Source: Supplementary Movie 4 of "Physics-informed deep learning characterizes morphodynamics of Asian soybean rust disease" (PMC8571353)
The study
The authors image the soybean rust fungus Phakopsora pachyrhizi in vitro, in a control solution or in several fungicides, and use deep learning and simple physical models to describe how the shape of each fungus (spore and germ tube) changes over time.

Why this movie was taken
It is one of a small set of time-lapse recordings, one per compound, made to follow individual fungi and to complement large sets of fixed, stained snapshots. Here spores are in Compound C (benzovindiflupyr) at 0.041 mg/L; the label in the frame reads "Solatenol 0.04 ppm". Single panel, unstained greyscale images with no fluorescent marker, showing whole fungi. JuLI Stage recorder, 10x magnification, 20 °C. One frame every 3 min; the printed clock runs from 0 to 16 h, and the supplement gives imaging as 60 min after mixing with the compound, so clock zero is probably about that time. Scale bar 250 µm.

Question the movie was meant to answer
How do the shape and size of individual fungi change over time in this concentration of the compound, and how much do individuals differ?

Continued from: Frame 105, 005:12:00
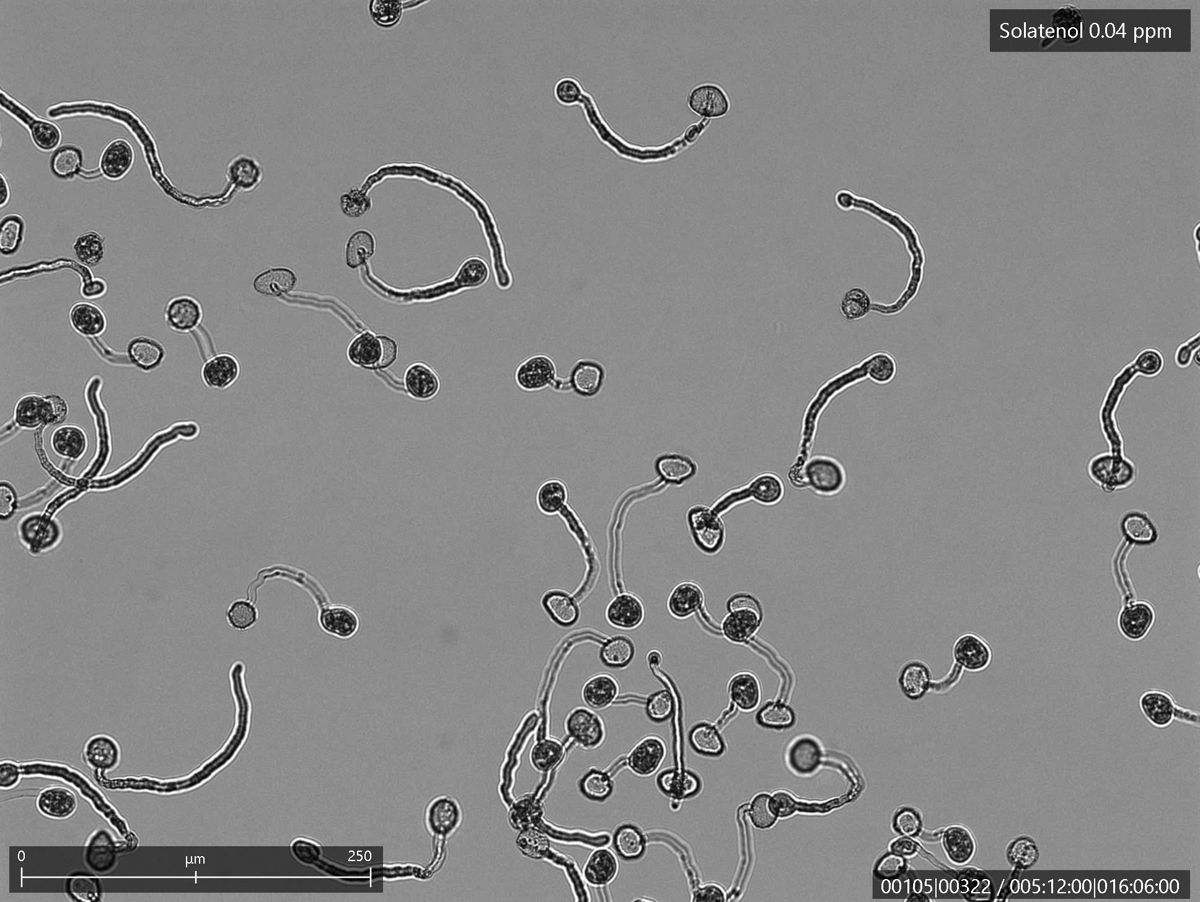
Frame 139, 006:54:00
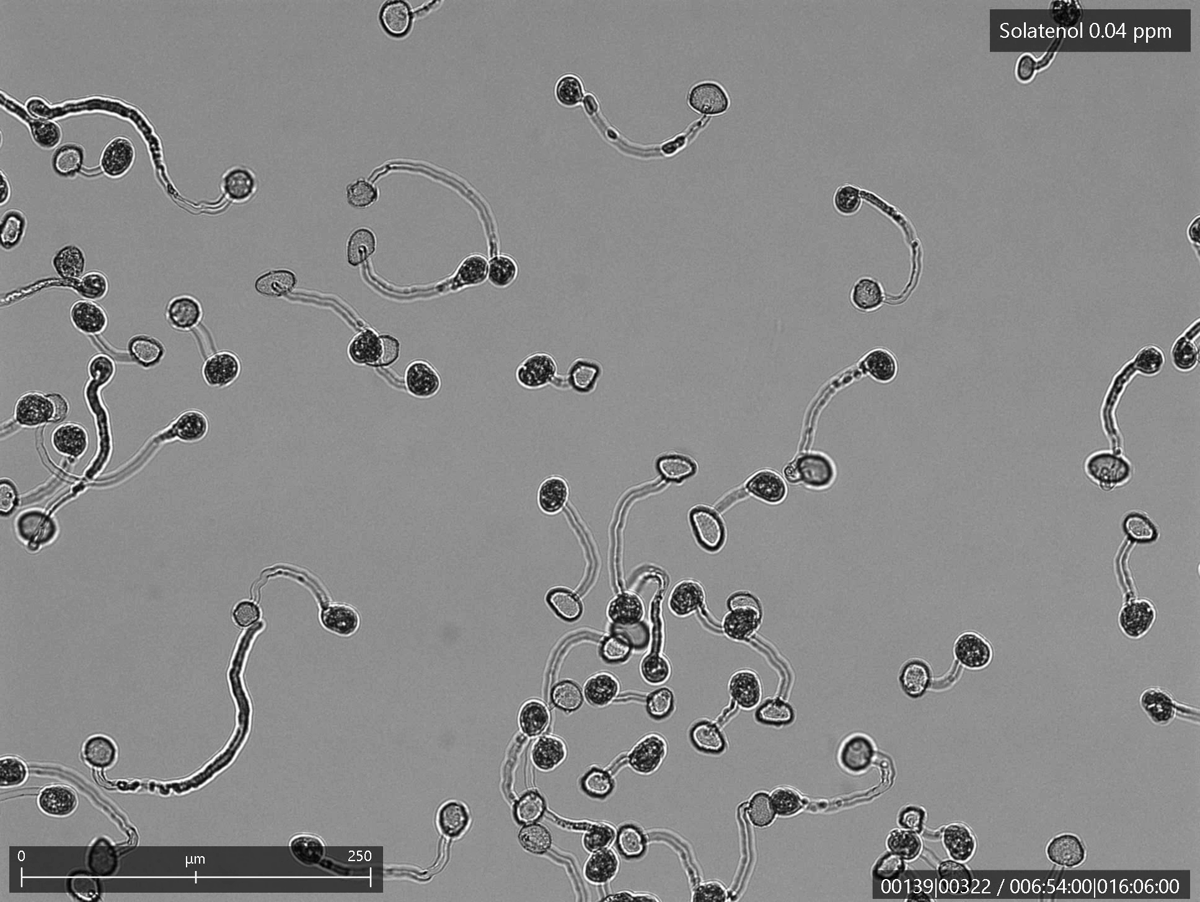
Appressorium formation is reaching the last long tubes, so nearly every germinated fungus in view has now made the switch despite benzovindiflupyr. An arched tube of about 155 µm swells at its tip, then empties toward it within about an hour. One of the two crossing tubes does the same, and the other has only just swollen. At least one tube, near 200 µm, has no clear swelling; it gained about 30 µm, slowed and nearly stopped while its spore end cleared.

Emptying is not always clean. In one fungus, several dark plugs have stayed in an otherwise clear tube for about 50 min, probably cytoplasm stranded between vacuoles. That could be incomplete transport or ordinary variation.

One fungus helps order the events: its narrow tip stays within a few micrometres from about 5:45 while its spore swings around it, and obvious swelling follows. Adhesion therefore probably precedes ballooning. A late starter near the edge has swollen on a tube of about 40 µm.

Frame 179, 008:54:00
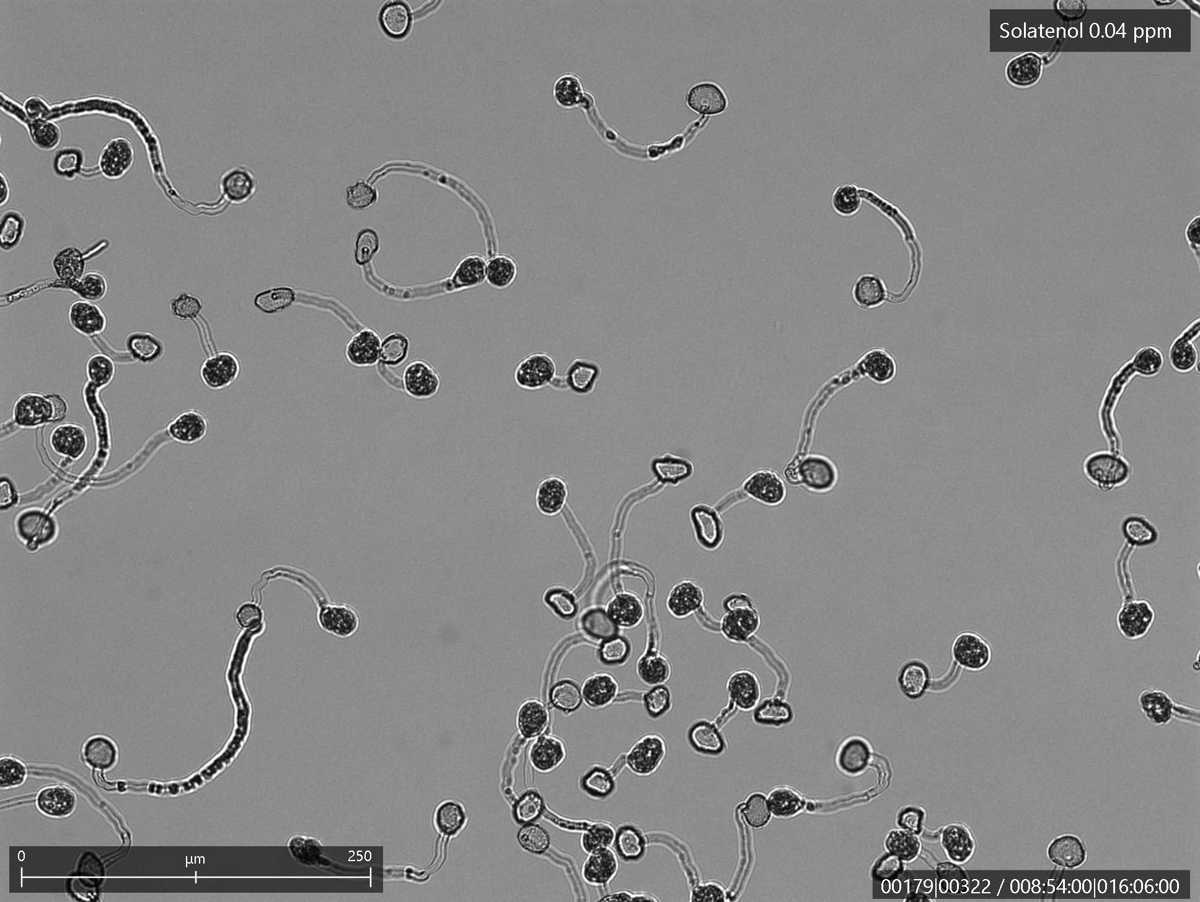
Transfer is largely finished, and the abandoned spores are now losing their shape. One shell stays smooth and round until 8:12 and is crumpled by 8:15, so it collapses within minutes; others become dented and angular. The wall is probably buckling as turgor is lost after the vacuole leaks or collapses. Their appressoria stay rounded and dark, the best evidence here for a sealing septum, although none is resolved.

Late fungi still progress in benzovindiflupyr. Near the top edge, a small oval swelling enlarges and darkens by about 7:54 while its spore pales, and an arched tube clears gradually over more than an hour, far slower than the earlier rapid emptying.

Several long tubes retain cytoplasm broken by clear gaps. The roughly 200 µm tube breaks up this way without a clear appressorium, and plugs in another persist two hours later, so transfer has probably stalled there; a drug effect is possible but untested.

The rough, granular spore that was still closed puts out a bud at about 7:24-7:36, reaching about 8 µm by 8:15 and nearly 20 µm by 8:54. It is probably a very late germ tube. Its apparent growth, about 0.3 µm/min, is a minimum because it seems to point out of the focal plane.

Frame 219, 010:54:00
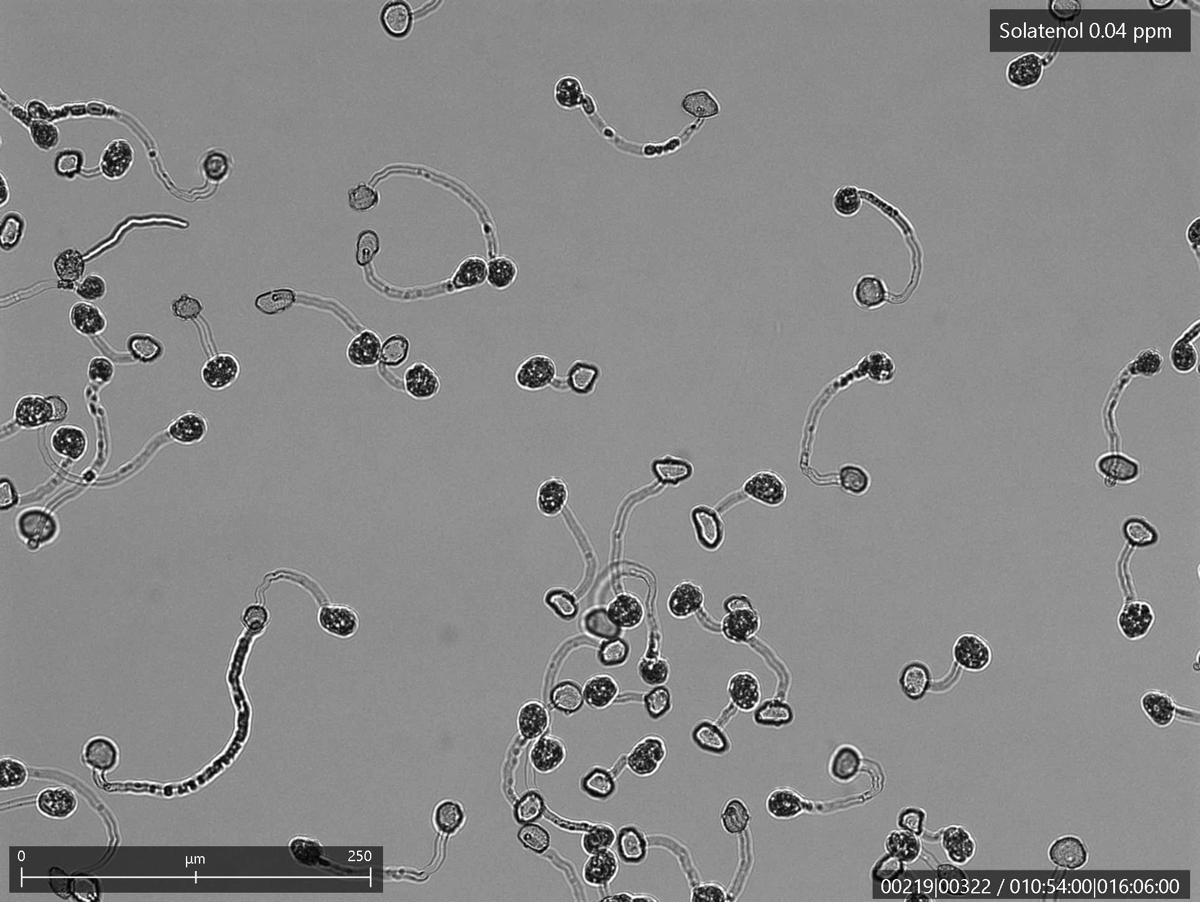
Three late tubes now lose most of their dark, gap-broken cytoplasm, so such gaps do not by themselves mean permanent arrest. The long upper-left tube clears mainly from its spore end between about 9:33 and 9:54. Another nearby stays dark until 10:15, then is largely clear by 10:33, with plugs left behind. Vacuoles probably push contents toward the appressoria, but these do not visibly enlarge, so breakdown inside the tube is also possible. The roughly 200 µm tube remains broken up and uncleared, as do the persistent plugs in the upper arched fungus.

The very late projection is confirmed as a germ tube: it reaches roughly 80 µm, growing steadily at about 0.5 µm/min. Benzovindiflupyr therefore still permits polarised growth after about 10 h, although that spore started late.

More cleared spores shrink or dent, and two swing away from their tubes, consistent with turgor loss. A few appressoria also look lobed, perhaps from contraction or early outgrowth; most remain dark and rounded.

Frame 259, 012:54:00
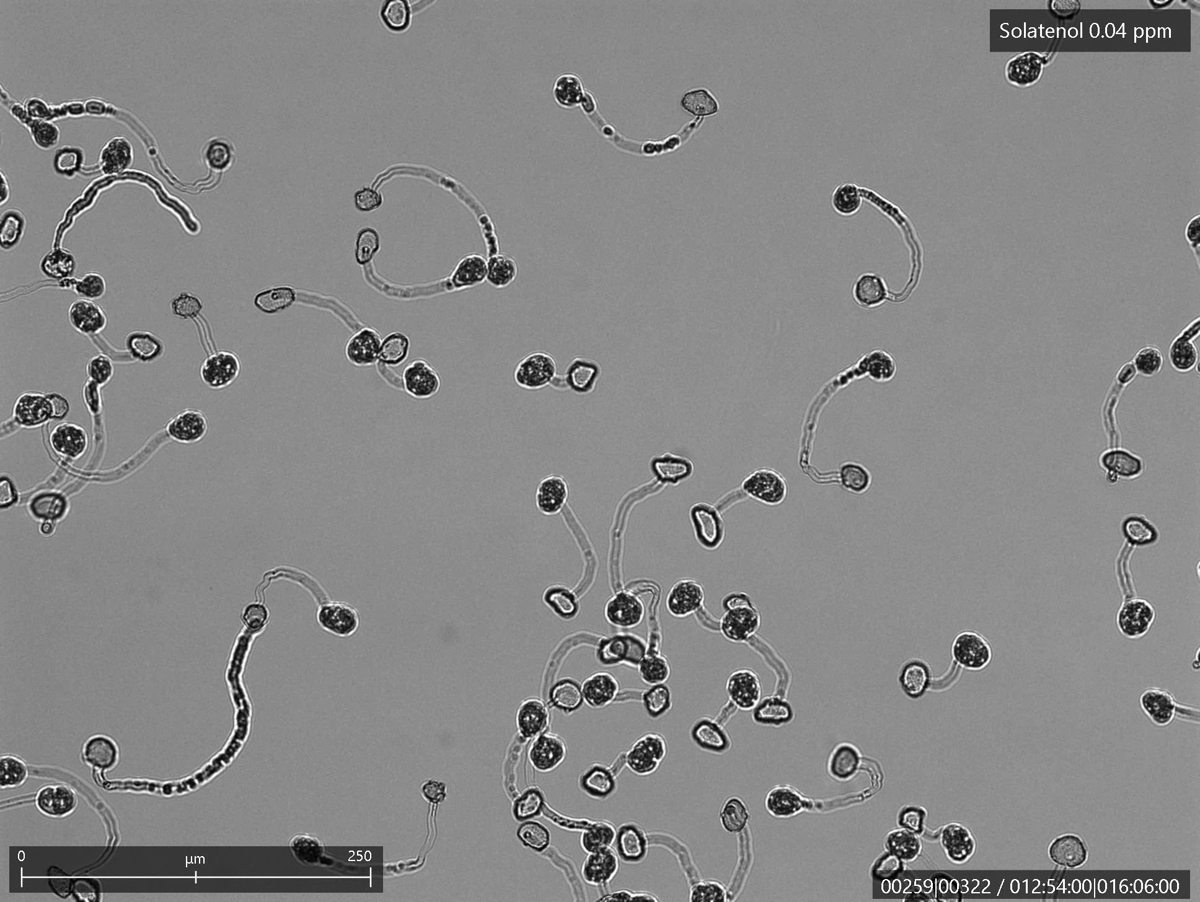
In two fungi, cytoplasm moves both ways between tube and appressorium under benzovindiflupyr, so those appressoria are probably not fully sealed. In one, the plugs beside the appressorium gather into a spindle by 11:24, vanish by 11:33 as the appressorium fills toward its neck, and return as a dark spindle of about 20 µm by 11:36. In an arched fungus, a leftover plug drifts to the appressorium by about 11:45; then, between 12:00 and 12:03, about 30 µm of dark, segmented contents fill the cleared tube and stay there. That is far too fast for hyphal regrowth, so contents most likely flowed back, perhaps as the pressure balance changed.

The last germ tube has almost reached its final length. Its tip stays at one spot from about 11:15, looking like a knob until 12:15; by 12:33 the tube lies flat as an arch of about 140 µm, with the tip still at that spot. The knob was therefore probably the tip bent out of the focal plane, perhaps attached to the substrate, while the tube bowed away from it. It has gained about 60 µm since 10:54, but only about 3 µm in the last 20 min. Its spore shows clear patches, suggesting that vacuoles are replacing exported reserves.

One empty spore crumples between 10:54 and 11:15. The roughly 200 µm tube stays uncleared, so its arrest looks lasting.

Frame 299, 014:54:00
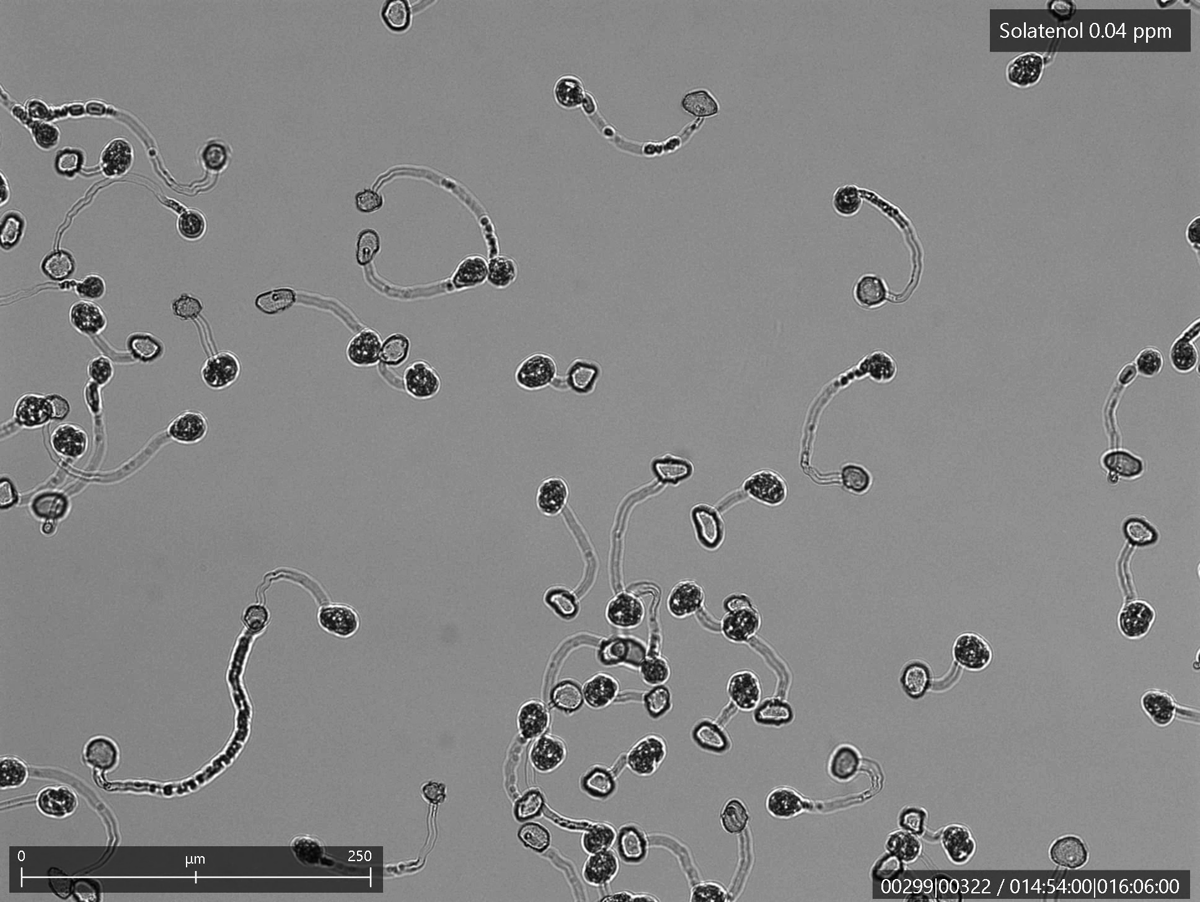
The last germ tube now completes the same programme as the early starters, after some 14 h in benzovindiflupyr. Its tip, stopped at about 140 µm, begins to swell at 13:09-13:15, some 5.5 h after the tube appeared. By 13:54 it is a rounded body, nearing 20 µm across, and most likely an appressorium.

Transfer begins before swelling is finished: the spore-side tube is already patchy at 13:15, the middle of the tube thins from about 13:27, and the spore is a clear shell by about 13:39-13:54. The clearing edge then moves tipward by some 75 µm in 36 min, and by 14:33 only a dark segment of about 20 µm remains beside the appressorium, where it stays. That is about 2 µm/min, somewhat slower than the fastest early emptying, perhaps because of slower vacuole expansion or limited energy, though one fungus cannot show a drug effect.

The other fungi barely change: the roughly 200 µm tube stays uncleared, and finished appressoria show no new outgrowths. They may be dormant or spent; any peg pointing into the substrate would be hidden.

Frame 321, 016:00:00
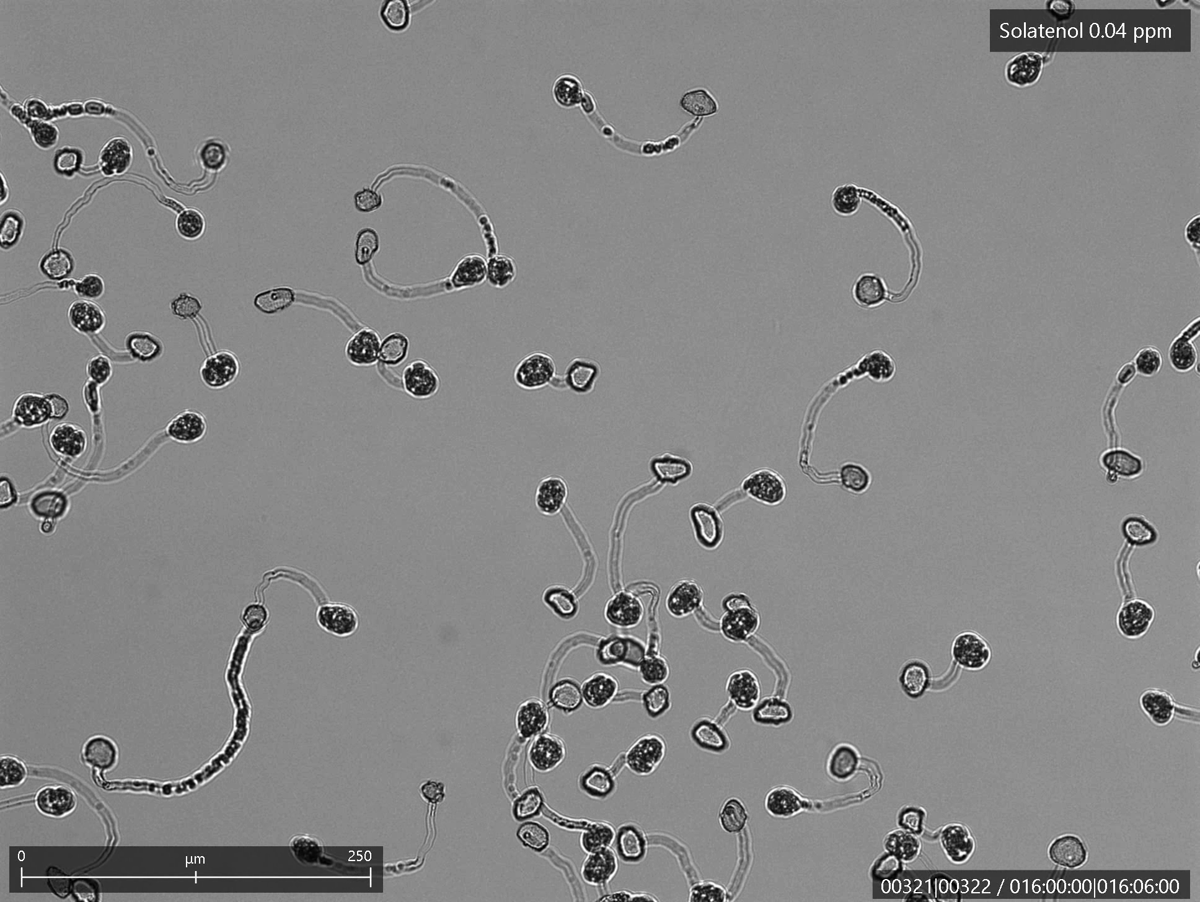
The population has come to rest: over this last 66 min no germ tube extends, no new appressorium forms, and I can resolve no further net transfer of contents. Appressoria keep their rounded outlines and dense granules beside cleared tubes and dented spore shells, so they have not visibly collapsed. That fits dormancy, with most stored reserves held in the appressorium, but unlabelled images cannot show whether they are alive, and penetration pegs could be hidden. Because contents flowed back into the tube in two fungi, a complete septal seal cannot be assumed for all.

Incomplete transfers stay incomplete. Residual plugs remain in several tubes, and the roughly 200 µm tube keeps its fragmented cytoplasm; its tip meets a neighbour's empty spore, which could conceal a small swelling.

At this dose of benzovindiflupyr, then, most visible fungi completed germination, growth and appressorium formation. They differed mainly in onset (minutes to about 7.5 h), tube length (a few tens of micrometres to about 200) and completeness of emptying. Whether the drug slowed or widened this range requires comparison with the control.

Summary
Each soybean rust spore turns stored reserves into a tip-growing germ tube, forms a swelling that is most likely an appressorium, and moves its contents into it. In benzovindiflupyr, which inhibits complex II, granular spores at 0:00 had bumps or knobs; by 2:42 most had tubes, the longest 100-110 µm, growing at about 0.6-0.7 µm/min. First swellings appeared around 2:09-2:42, became common by 3:33, and reached nearly all tubes by 6:54. Swellings filled with dark granules as spores, then tubes, cleared. Clearing advanced at about 2-3 µm/min in some fungi and took over an hour in others, probably driven by vacuoles. From about 8 h, empty spores dented and crumpled, one within 3 min, probably from lost turgor, while swellings stayed rounded. In two fungi, contents flowed back into the tube around 11:36 and 12:03. One spore germinated near 7:30 and completed the sequence by about 14:33. At 16:00 the population was static. Enough energy therefore remained for the whole visible programme, but septa, melanin, penetration and viability could not be seen. In other work, this species forms melanised appressoria on polystyrene within 6 h (PMC3431228).

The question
Largely answered for individual shape change: compact spore (0:00), spore with narrow tube (2:42), dumbbell of spore, tube and swelling (5:12), then dark swelling beside an emptied tube and shrunken spore (10:54, 16:00). Size increases until swelling is complete; spores then shrink. Individuals differ strongly: tube emergence ranged from minutes to about 7.5 h, final tube length from a few tens of micrometres to about 200, and swelling from about 2 to 13 h. Emptying was complete, patchy or stalled. Tubes pointing out of focus make some lengths and onsets uncertain. The paper's control movie (DMSO) shows the same sequence, but faster and more uniform: most spores already had knobs or short tubes at 0:00, cleanly tracked tubes grew at about 1.0-1.3 µm/min, swellings began near 1:15, and the tubes of germinated fungi in view were essentially clear by about 4:10, with no large stranded segments left. This fits slowed growth and transfer in the drug, but one field per condition and unequal starting stages keep it a comparison, not a dose response.

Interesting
1. Incomplete emptying is most obvious in long tubes: plugs persist at 10:54 and 16:00, and the roughly 200 µm tube never clears. Control tubes, some over 100 µm, clear almost completely, so limited energy under complex II inhibition is a plausible cause; reserves exhausted by very long growth are another. The pattern is clear in several fungi; the cause is a guess. Test: compare emptying against length in control and dose series, with lipid and vacuole dyes and an ATP reporter.

2. One rough, granular spore germinated about 7.5 h late, yet grew at about 0.5 µm/min and differentiated. Dormancy, self-inhibitors or delayed drug tolerance could explain it. The event is certain, the cause unknown; one control spore stayed closed throughout, so late or failed germination need not come from the drug. Test: score late germination with and without drug, at different spore densities and after washing.

3. Contents returned abruptly from two swellings into cleared tubes (20 µm by 11:36, 30 µm between 12:00 and 12:03), too fast for regrowth, which suggests backflow through an incomplete septum. Sure of the reappearance, fairly sure of backflow, unsure what drives it. Test: calcofluor staining of septa, nuclear labelling and photobleaching of a cytoplasmic dye.

